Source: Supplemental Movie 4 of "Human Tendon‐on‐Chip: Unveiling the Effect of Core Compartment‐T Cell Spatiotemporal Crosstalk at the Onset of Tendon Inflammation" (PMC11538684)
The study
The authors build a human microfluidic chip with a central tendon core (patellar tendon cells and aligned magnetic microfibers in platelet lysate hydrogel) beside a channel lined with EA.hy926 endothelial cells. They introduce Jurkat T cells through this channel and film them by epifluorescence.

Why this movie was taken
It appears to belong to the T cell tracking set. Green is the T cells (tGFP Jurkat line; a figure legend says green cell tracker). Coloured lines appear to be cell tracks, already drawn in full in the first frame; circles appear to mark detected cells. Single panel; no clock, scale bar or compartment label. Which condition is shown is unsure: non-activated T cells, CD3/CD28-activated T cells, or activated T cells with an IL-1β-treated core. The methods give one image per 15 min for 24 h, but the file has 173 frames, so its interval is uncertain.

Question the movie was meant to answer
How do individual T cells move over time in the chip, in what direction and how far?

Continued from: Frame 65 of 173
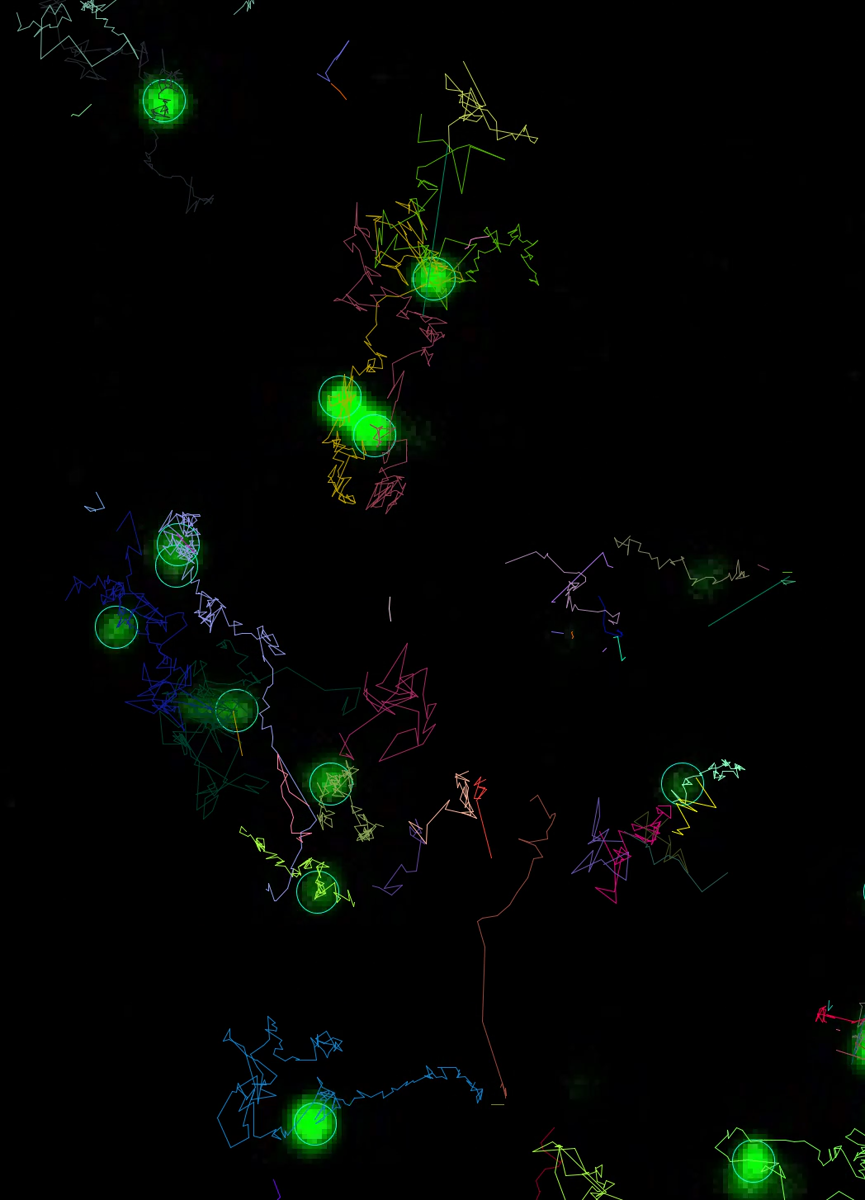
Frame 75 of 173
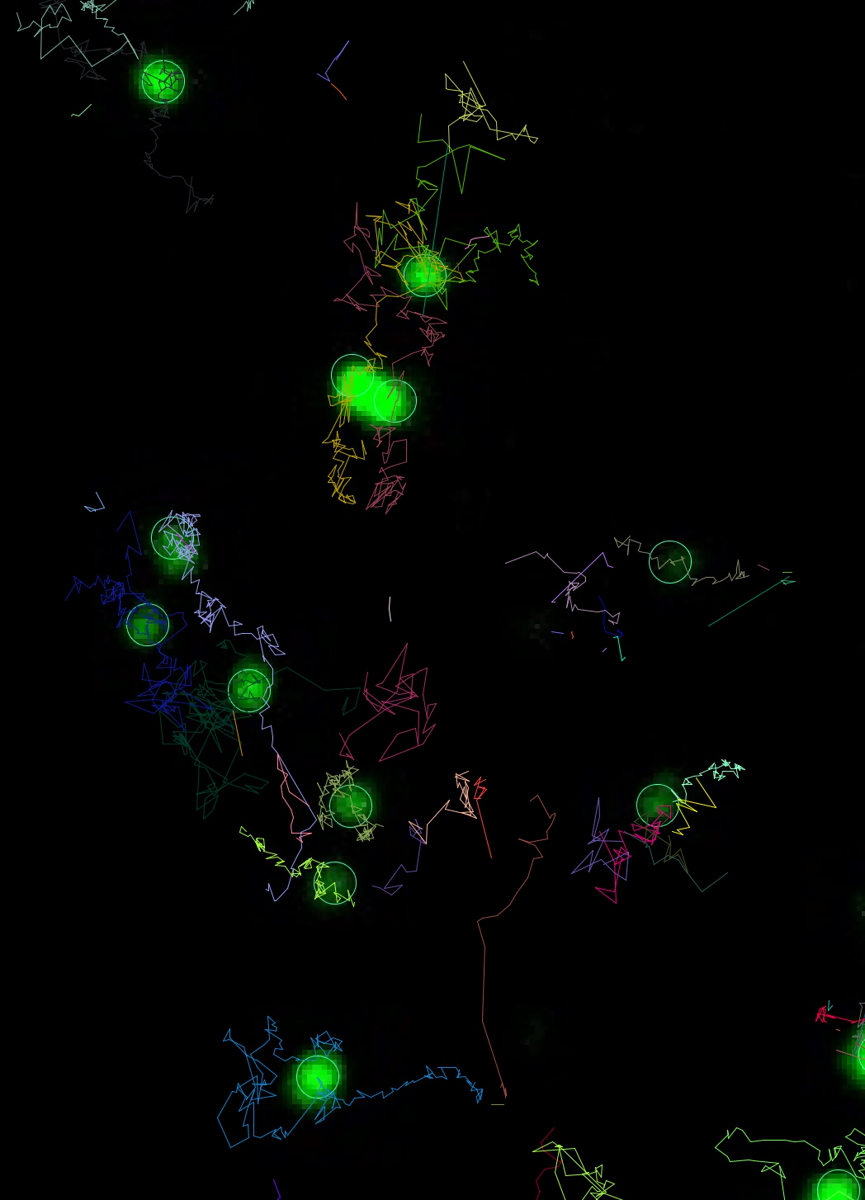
The T cells again move in short, individually timed bursts. The cell near the lower right corner stays close to its position at first, briefly drops out of view, then covers more than a body width in a late run outward along the bottom edge, assuming it is the same cell. The bright lower cell instead turns inward and advances about a body width in separate steps. These opposed courses fit repeated repolarisation better than flow or a common tendon cue, though brief detachment could also produce the fastest jump.

The joined cells first rock about their junction with little net travel, then shift together by about half a cell width while their axis holds. The adhesion thus allows both pivoting and shared displacement, probably depending on whether the partners' traction happens to agree.

In the left-hand group, the middle cell's detection returns to a single body before a late jump, supporting the earlier suspicion of a detection switch. The dim cell at right regains detection and drifts nearly a body width, so dimness does not mean immobility.

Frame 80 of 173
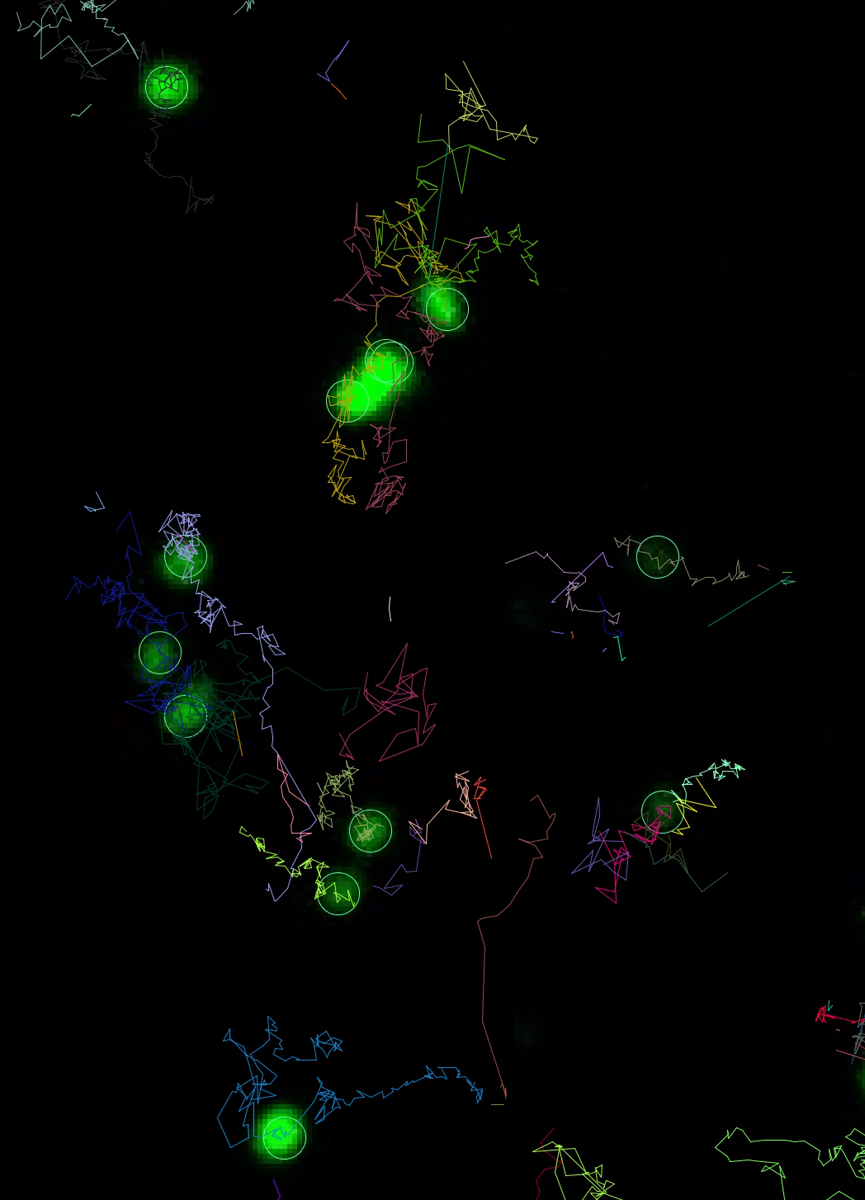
The T cells keep switching between pausing and brief relocation, each on its own timing. The bright lower cell reverses its recent inward course and heads toward the bottom edge, building from small steps to one large step and then stalling after about one and a half body widths. The cell above the joined pair dithers before lurching a body width toward it in the last step, its signal slightly elongated. That could be a polarised cell pulling forward, but blur or overlap is possible. The left-hand group's middle cell crosses toward its neighbour, but its signal splits into a smeared, two-part haze midway, so a second cell or another detection switch may account for some of the jump.

The doublet swings through level, briefly shifts by over half a cell width, returns and tilts more steeply, with almost no net travel. The extra detection on one partner is probably an overcount.

The lower-right corner cell leaves view at once and its edge neighbour fades out gradually, so their tracks here are cut short by the field, not by arrest. Several cells edge bottomward while others stay put, too uneven for shared flow.

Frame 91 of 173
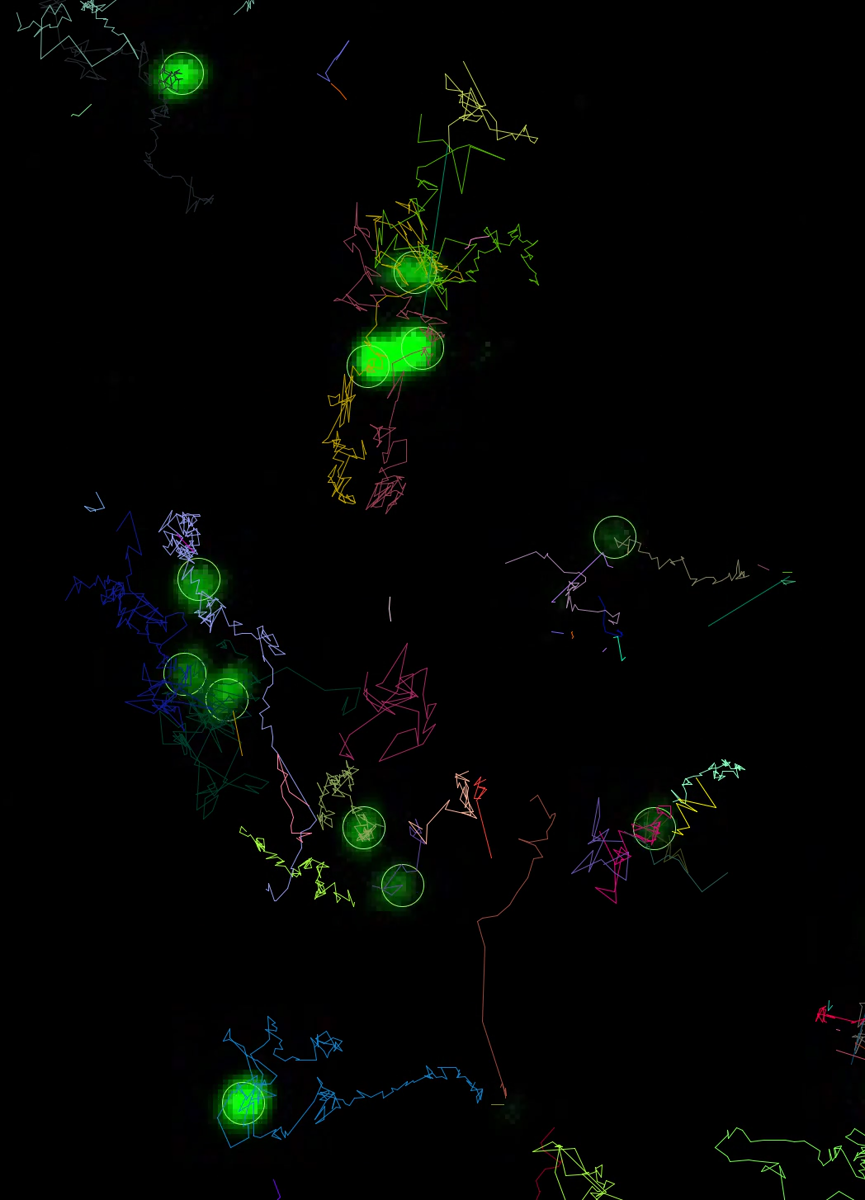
The T cells show that contact need not become adhesion. In the left-hand group, the cell that began nearest the group's outer edge closes on the former middle cell; their signals meet, part for two frames, then meet again as the interval ends. By contrast, the single cell that had lurched toward the joined pair never touches it: it pauses about half a body width short, jumps over one body width away, then curves back above the pair with a dark gap still between them.

The doublet's own bond holds: early on its axis flattens toward level while its centre moves almost a cell width, then it nearly stays put. Traction probably aligned briefly, then lapsed.

Two dimmer cells make slower but more persistent runs in opposite directions: the one at right covers about a body width, and the lower member of the pair between the left-hand group and the bright lower cell covers a little more, passing beneath a nearly still neighbour. The latter loses detection twice while its haze persists, and the drawn path breaks along its route, so one migrating cell is probably counted as two short tracks.

The bright lower cell stalls, then turns back inward by over a body width. These divergent courses again favour individual repolarisation over flow.

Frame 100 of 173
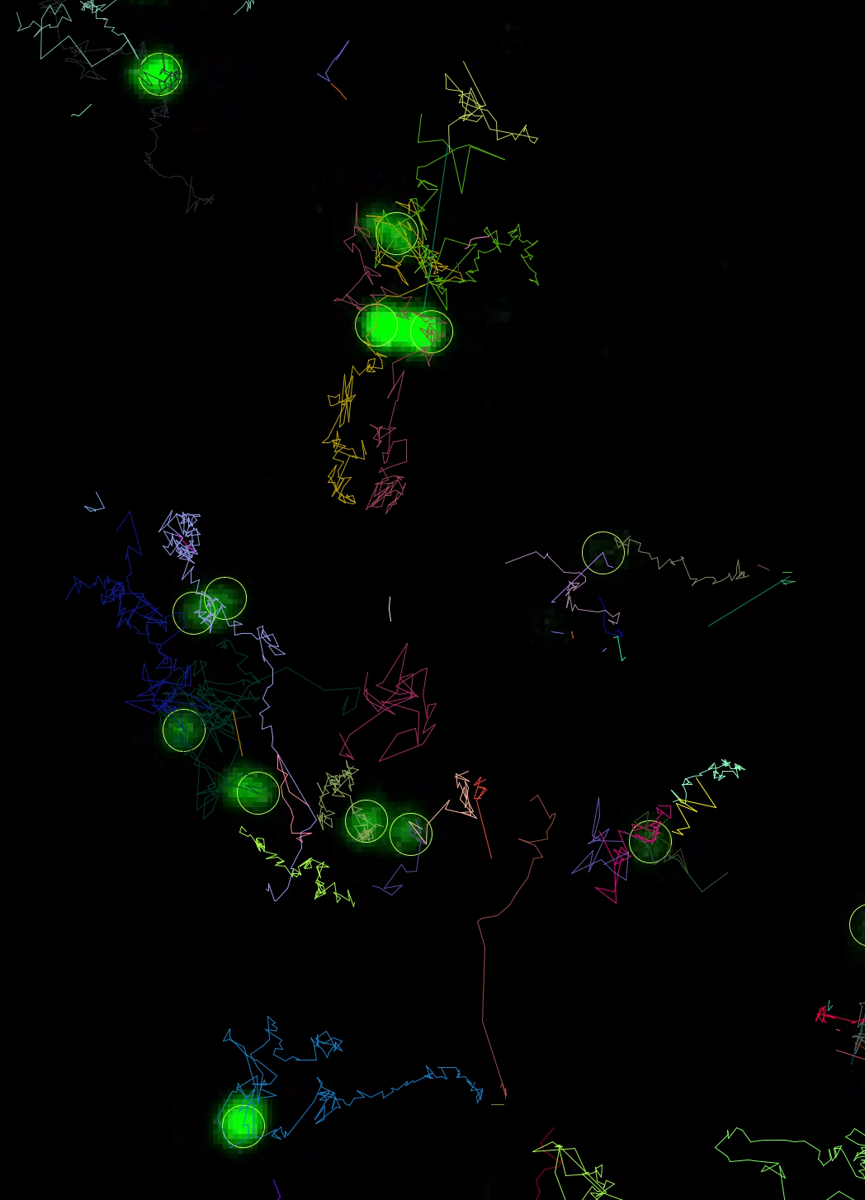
The left-hand group of T cells is loosening because its members move at different rates. The cell now in the middle (it began nearest the group's outer edge) and its lower neighbour (the group's former middle cell) part and mostly jitter at first, then run bottomward together, covering more than one and about two body widths, while the upper cell shifts by less than one. The lower neighbour's signal briefly broadens into two detections, so overlap may distort its early path. Near-simultaneous repolarisation, perhaps to a local cue, is possible, but so is coincidence.

Farther along, the previously migrating dim cell turns back up through another detection gap and ends beside its nearly still neighbour. That is proximity, not yet proven adhesion.

The doublet holds a shallow tilt, then flattens past level while its centre rises about half a cell width. The single cell above it also moves away upward, so the gap persists. These runs oppose the left-hand group's, again arguing against shared flow.

The faint right-hand cell dims and flickers. One detection lands off its haze, so that apparent jump is probably false.

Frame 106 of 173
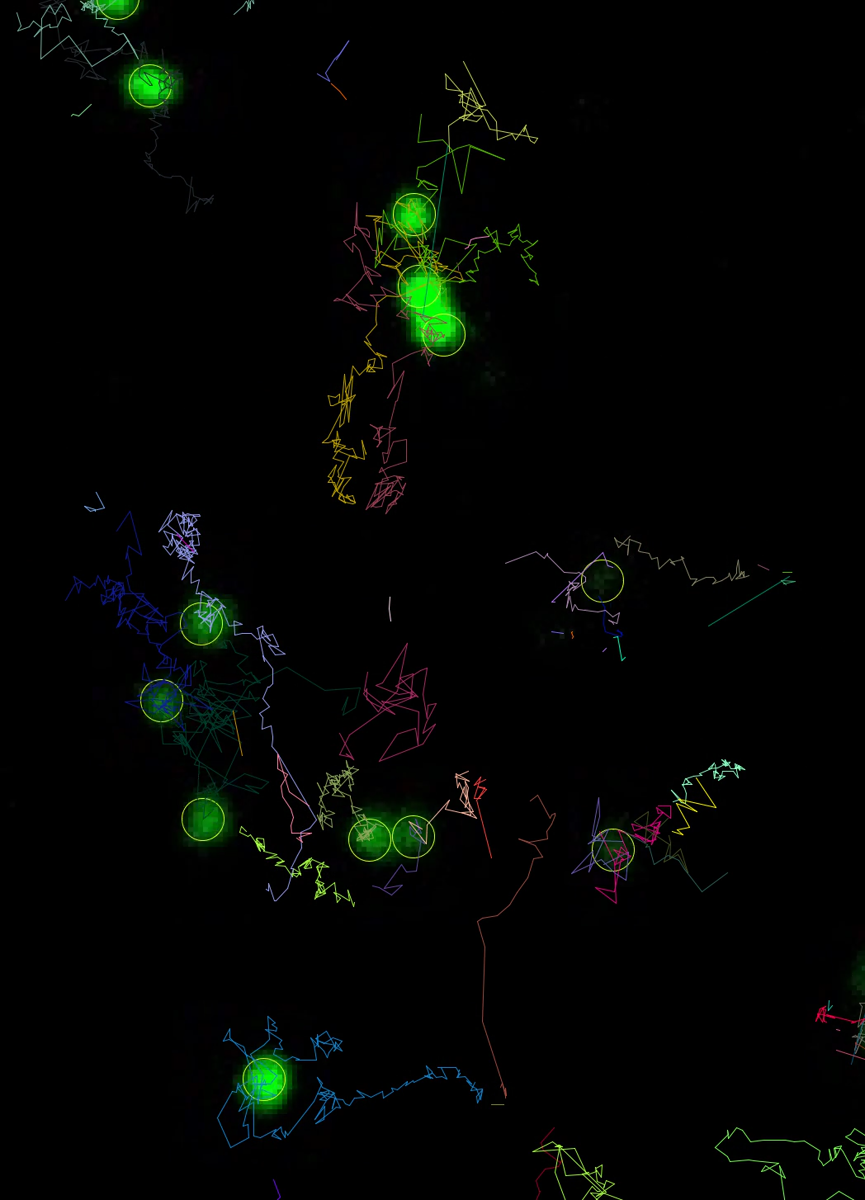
The bond between the joined T cells acts as a hinge again. Their axis swings from level to nearly upright over several frames, then relaxes slightly. One partner moves more than a body width in an arc while the other shifts much less, so unequal traction is the likeliest cause, though the moving cell could be pulled passively.

The single cell above drops almost into contact, then withdraws without joining. Its signal later splits into two dim bodies, becomes compact, smears sideways and becomes compact again. This could be one fast-moving cell blurred during capture or two overlapping cells; a division is not supported.

The left-hand group's two recent co-runners now part: the middle cell moves upward by nearly a body width, while its lower neighbour jitters, then runs down and outward by over one. That weakens the earlier idea of a shared local cue. Farther along, the dim neighbours stay side by side, but their spacing varies, so firm adhesion remains unproven. The bright lower cell climbs about a body width, mostly early, then wobbles.

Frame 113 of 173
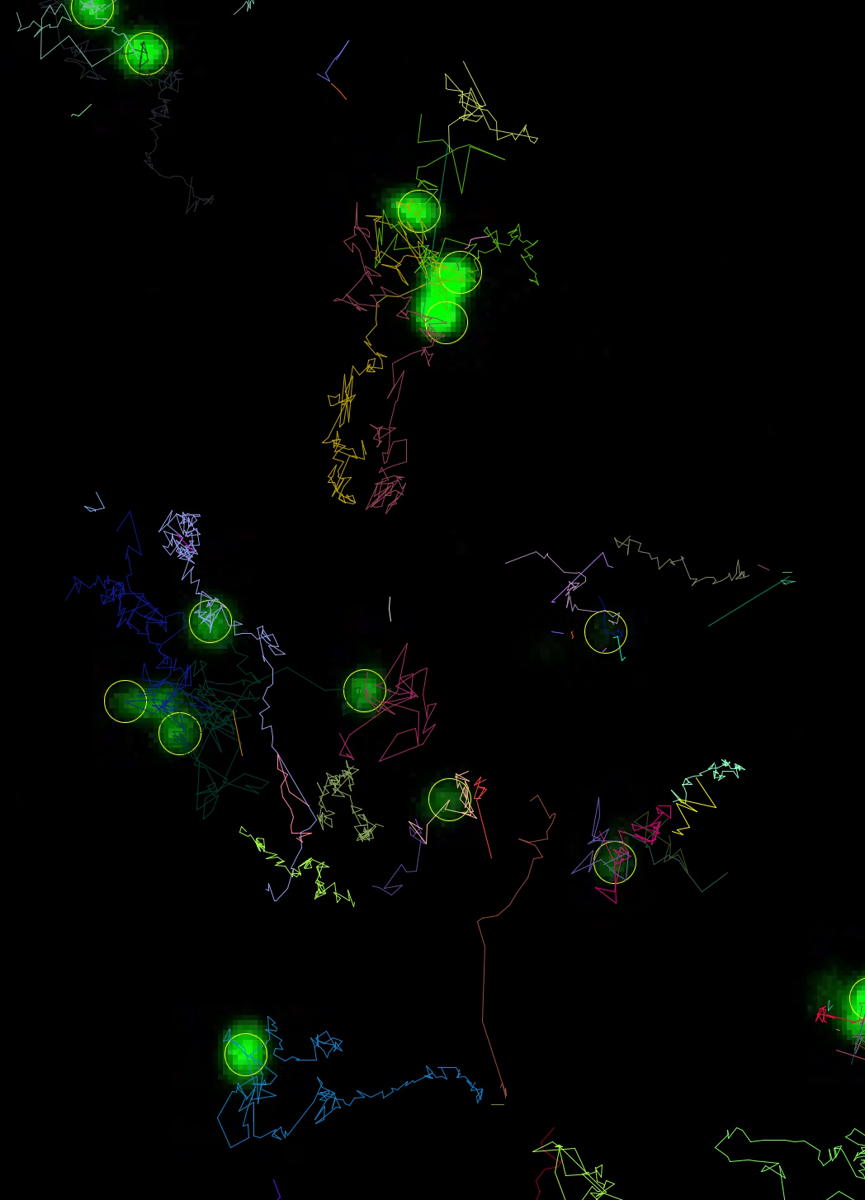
The side-by-side dim T cells separate, so their closeness was not durable adhesion. They stay together at first; then one is missing from its place in a single step, just as a similar cell appears more than three body widths above. The remaining neighbour then moves off. If it is the same cell, brief detachment explains such a jump better than steady crawling, but no drawn path joins the two positions, so a different cell coming into focus is equally possible.

In the left-hand group, the lower neighbour reverses. It smears and dithers, then climbs nearly two body widths into apparent contact with the middle cell, undoing their recent parting. Their signals remain bridged, although overlap hides who is who.

The doublet's hinge swings through upright to the opposite lean, its upper partner moving most. The single cell above stretches toward it, then withdraws again, suggesting that repeated encounters are not enough for stable bonding. A bright cell also enters from the right edge.

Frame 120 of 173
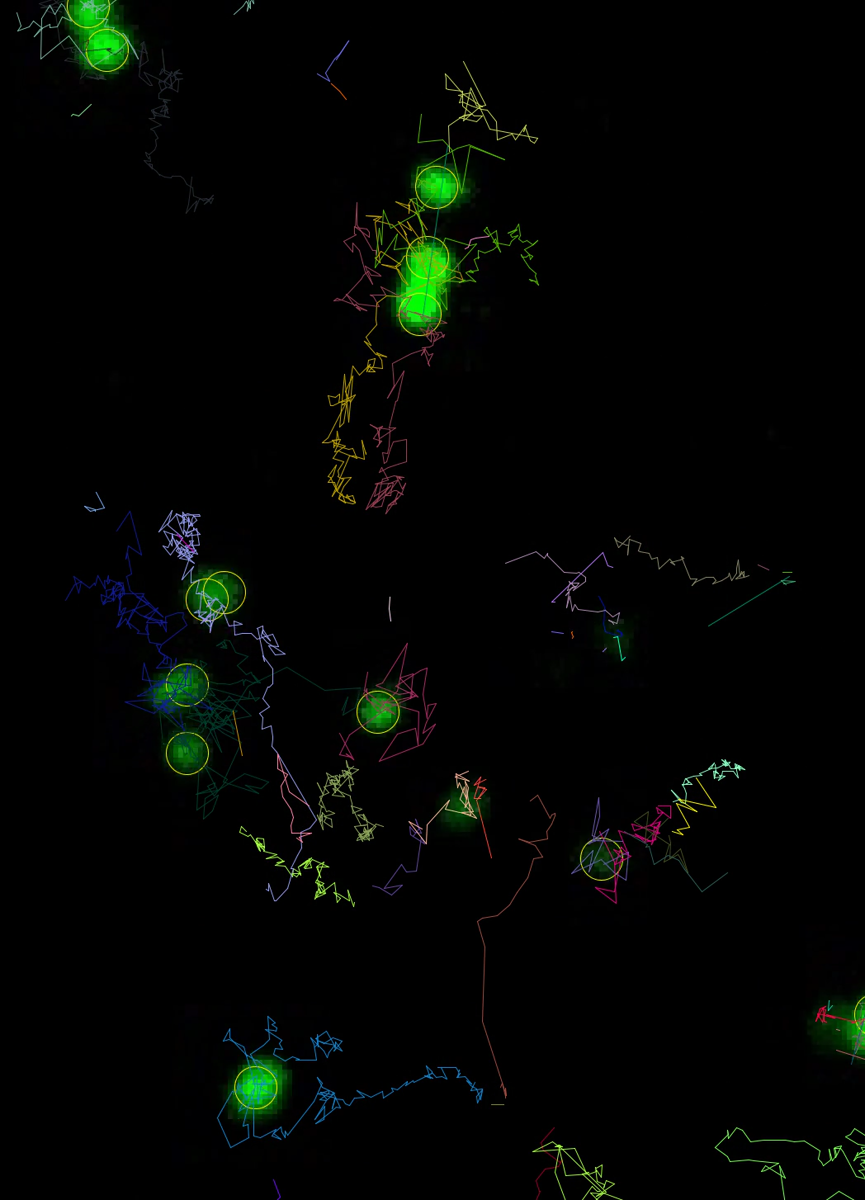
The T cells continue to make and break contacts, and the apparent contact in the left-hand group proves short-lived. The two cells first stay close, then the middle one climbs while its lower neighbour hardly moves, leaving a clear gap that persists. A dim haze still overlaps the middle cell, so a further cell at another depth may be confusing this site.

The upper-left cell instead closes about a body width, in small, mostly same-way steps, until its signal meets that of its edge neighbour. Brief polarised crawling is probable, but adhesion is unproven.

The doublet's bond again carries both partners: they shift by about two-thirds of a cell width, mostly early, while their axis rocks and ends closer to upright. The single cell above moves away in one step and then lingers nearby.

The bright lower cell moves inward, pauses, then reverses by about a body width in the last step. The newly appeared dim cell only jitters locally, so its sudden arrival was not the start of a sustained run.

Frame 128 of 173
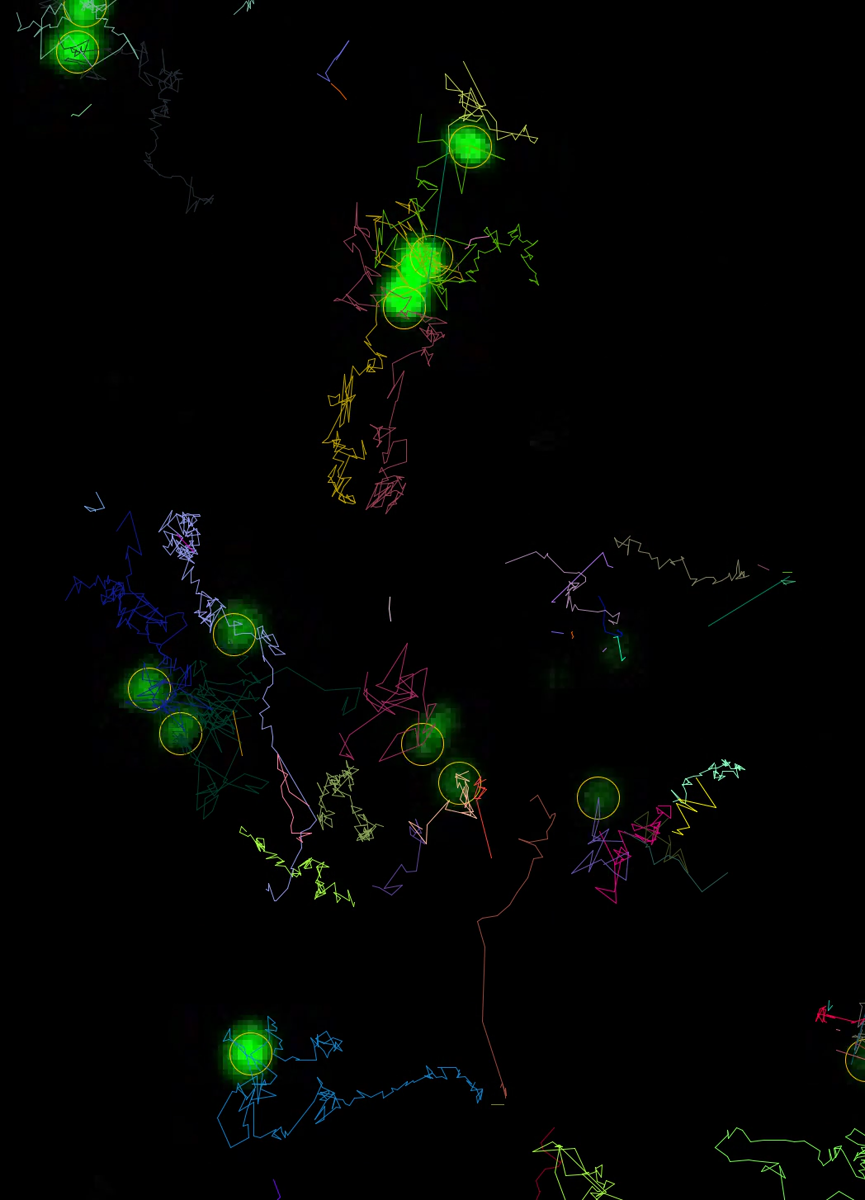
The T cells keep forming and loosening close encounters. The recently appeared dim cell breaks from its local jitter, shifts sideways and then down, closing the gap to its former neighbour from nearly three body widths to just over one. It also backtracks, and its signal finally smears into two parts, so intermittent polarised crawling is probable but an overlapping cell could distort the path. They do not touch.

In the left-hand group, the middle and lower cells briefly converge into one brighter signal, then separate but stay close, so this contact again lacks the doublet's durability. The upper cell works downward by about a body width. The upper-left cell swings partway around its edge neighbour while still touching it, so that contact is now persisting.

The doublet rocks with little net travel, while the single cell above veers away, its signal splitting before compacting. The bright lower cell dips and then climbs late, and the right-edge cell slips mostly out of view. These differing courses still show no common cue.

